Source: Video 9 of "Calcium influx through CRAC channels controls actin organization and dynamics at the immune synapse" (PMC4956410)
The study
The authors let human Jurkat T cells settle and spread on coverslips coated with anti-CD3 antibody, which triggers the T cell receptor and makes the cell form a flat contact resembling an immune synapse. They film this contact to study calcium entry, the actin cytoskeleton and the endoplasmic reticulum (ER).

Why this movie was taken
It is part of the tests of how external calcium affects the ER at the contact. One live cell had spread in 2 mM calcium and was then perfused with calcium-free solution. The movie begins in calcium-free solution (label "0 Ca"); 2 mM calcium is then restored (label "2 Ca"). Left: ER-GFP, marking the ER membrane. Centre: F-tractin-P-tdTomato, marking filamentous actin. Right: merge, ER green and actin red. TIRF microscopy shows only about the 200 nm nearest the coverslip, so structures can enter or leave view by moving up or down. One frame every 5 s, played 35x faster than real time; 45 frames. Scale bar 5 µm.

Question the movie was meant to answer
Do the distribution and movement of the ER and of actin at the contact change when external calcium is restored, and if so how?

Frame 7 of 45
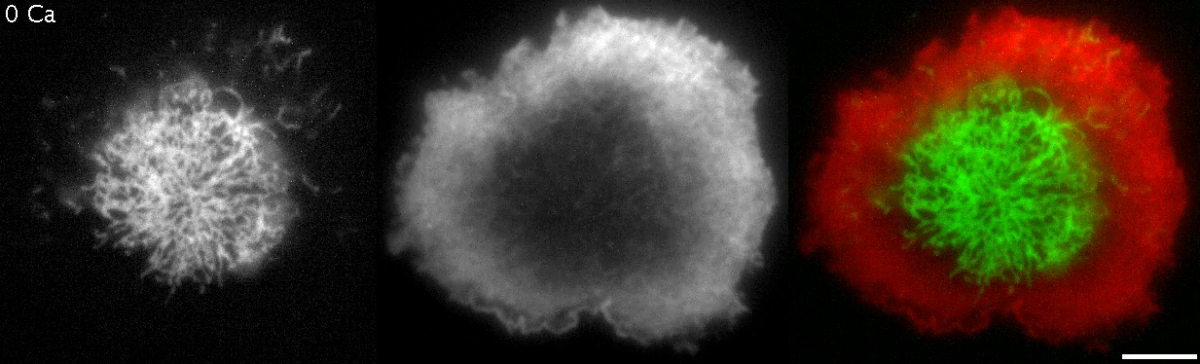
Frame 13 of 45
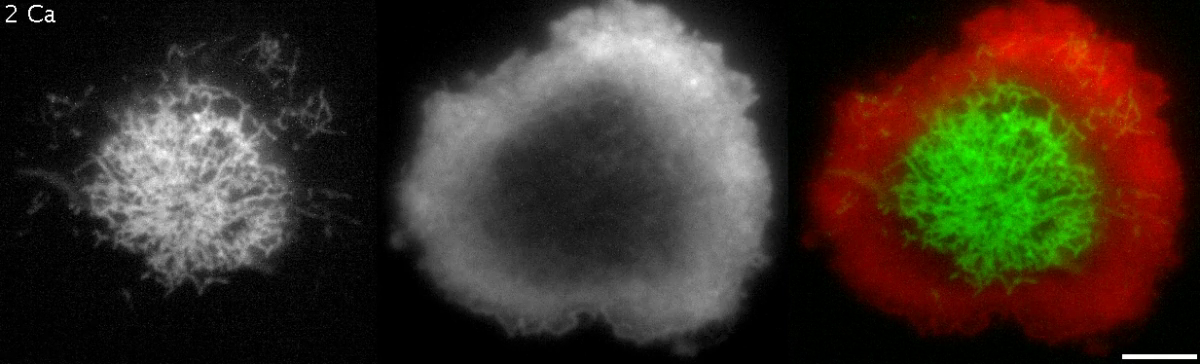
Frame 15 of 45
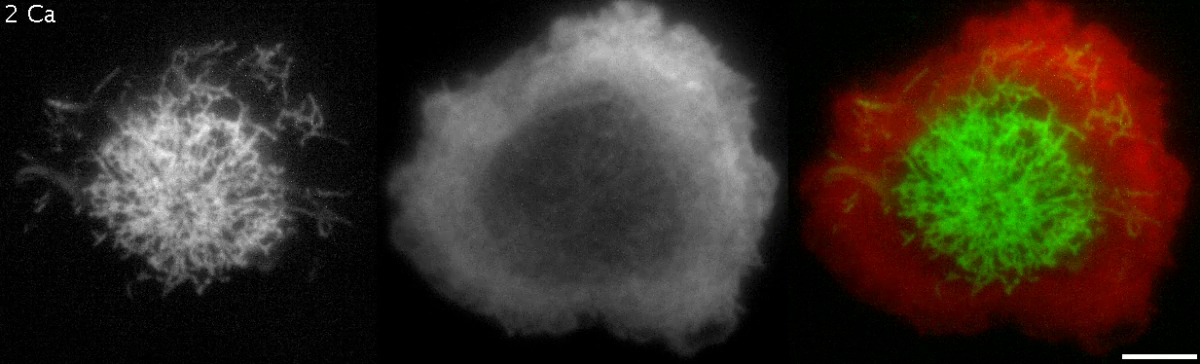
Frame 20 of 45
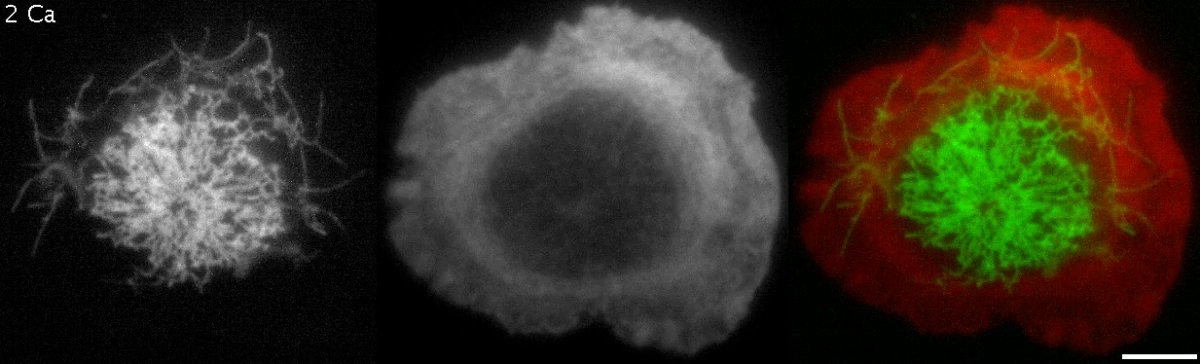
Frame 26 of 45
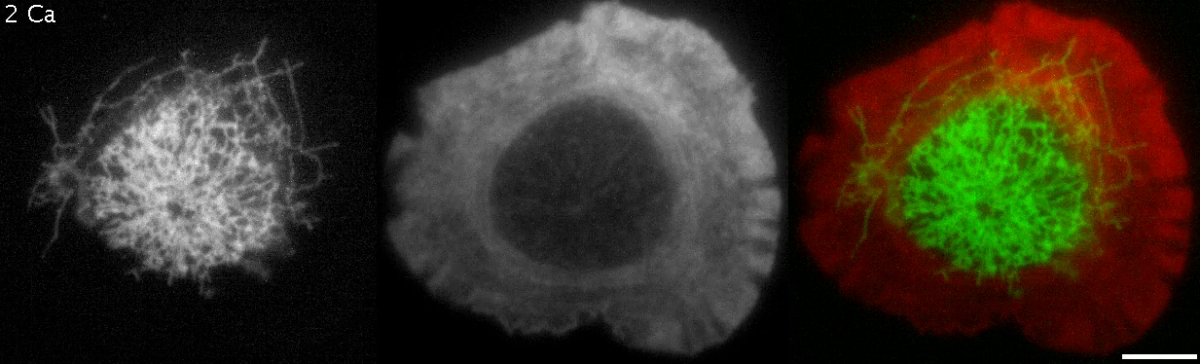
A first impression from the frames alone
Transient F-tractin pulse over the central ER while the ring loses F-actin. Seen: within 10-15 s of calcium's return F-tractin rises in the actin-poor centre and then fades by about 35-65 s, while the outer ring dims and does not recover. ER-GFP in the same area does not brighten with it, so closer contact with the coverslip is unlikely. Known: calcium influx in other cell types triggers rapid cortical actin loss and INF2-driven assembly on the ER (PMC5140269). Inference: this T cell contact may go through a similar calcium-triggered actin reset. Here, however, the ring is left in a lasting new state (sparser and flowing) rather than restored. The rival explanation is F-tractin released from the ring spreading through the cytoplasm.

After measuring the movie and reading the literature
Brief actin-probe haze when calcium returns
In one filmed T cell, returning calcium made the actin probe in the actin-poor centre of the contact brighten by about a third for roughly 30 seconds while the outer actin ring dimmed; the extra light was a smooth haze of untested cause, and two comparable cells did not clearly repeat it.

The tests that would name the cause (a soluble red protein, phalloidin at the peak, INF2 loss, mock perfusion) do not exist for these movies. And the pulse rises above baseline in only 1 of 3 cells filmed through calcium return: Video 6 shows a rebound below its starting level, and Video 12, at coarser sampling, shows none.

What is seen in this cell is real. As calcium returns and the actin ring collapses (116 to 79.5 grey levels, later 90.5), the actin-poor centre over the ER brightens from 37.2 +/- 0.5 to 49.0 within 15 s and is back by 40 s. Defocus would need a blur far beyond what the images show, bleaching cannot raise a signal, and ER-GFP dims about 8% rather than brightening.

The extra light is nearly featureless. Detail shared between frames does not rise, so its share of the mean drops from 0.043 to 0.030; the same measure rises from 1.5 to 4.1 when filaments appear in the centre of Video 6 on calcium removal. In the centre, the gain depends on how dark a pixel was (48% of variance) and almost not on ER brightness, which adds 0.3%; the ER slope is +0.011 or -0.016 where strict proportionality predicts 0.069.

I favour probe freed from the ring (about 50%, inferred). The paper calls F-tractin low affinity, shows faster depolymerisation in calcium, draws a larger free monomer pool and shows monomers crossing the contact in seconds.

Several measurements go against this. The haze fades in 25 s while the ring stays low, so freed probe must rebind out of view. Fine actin-ER texture correlation turns positive only during the pulse, the highest of 42 windows, although +0.07 lies within a rotation null. A wider region gave a larger ER coefficient, confounded with radius. Video 12 loses ring actin with no pulse. Video 6 has a central overshoot on the opposite solution change, so a perfusion contribution is untested.

ER-based actin assembly, known from the calcium-mediated actin reset in other cells including immune cells (PMC5140269), therefore remains possible at about 28%. What is left as new is a similar time course in one T cell. A later small focus in an ER gap (frames 17-20) looks more filamentous, but an unrelated blob before calcium was nearly as strong.

The source paper reports ring loss as a whole-contact average and prints an apparent pulse-phase frame in Figure 4A without comment. This is a modest, mostly ordinary finding.

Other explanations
1) Unresolved F-actin made on or near the ER (INF2 actin reset), about 28%. For: timing within the published range; fine-scale actin-ER correlation is about -0.1 before, +0.07 in frames 14-17, and that window ranks first of 42, the best non-overlapping one being -0.01. Against: +0.07 is about 1.3 SD of a rotation null and not the tallest lag-map peak; loss of filaments between tubules would also remove the negative value; coarse brightness does not follow ER.
2) Severed filament fragments drifting in cytosol, about 10%. For: smooth, and slower to clear than free probe. Against: no direct evidence.
3) More cytosol in the evanescent field as the ER lifts, or a perfusion effect, about 10%. For: ER dims 8%; Video 6 has a larger central overshoot on the opposite solution change. Against: ER stays dim after the haze has gone; no mock exchange exists to settle it.
4) Focus, bleed-through or display, about 2%: blur simulation and falling ER signal argue against.

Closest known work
Nearest: PMC5140269 (opened by keyword), calcium-mediated actin reset. Same: calcium influx, cortical actin loss within seconds, transient probe rise over the ER (peak under 1 min, reversal under 5 min) in a panel including immune cells (mouse monocytes and neutrophils listed), phalloidin confirmed in MCF-7. Differs: keyword search found no Jurkat or T cell; filaments there are INF2 dependent; the cortex is restored, here the ring stays about 22% below its start. Left as new: one T cell with a similar time course, without evidence of filaments.
PMC4956410 (opened; source): same cell, ring loss and depolymerisation, no central pulse described.
Abstract only: PMC8873515 (centrosomal actin in lymphocytes), PMC3708132 (INF2 in T cells, microtubules), PMC12868199 (calcium/INF2 perinuclear rim), PMC4448150 (actin depletion at killer T cell synapses).

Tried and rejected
Defocus, bleaching, saturation, bleed-through and ER approach as full causes. Actin-ER fine texture: time-locked but within the rotation null. Coarse ER dependence: absent in the centre, present in a wider confounded region. Release-clearance fit: not decisive. A check's masks discarded because the thresholded disc seemed to include area outside the centre. Literature searches for a T cell actin reset found none.

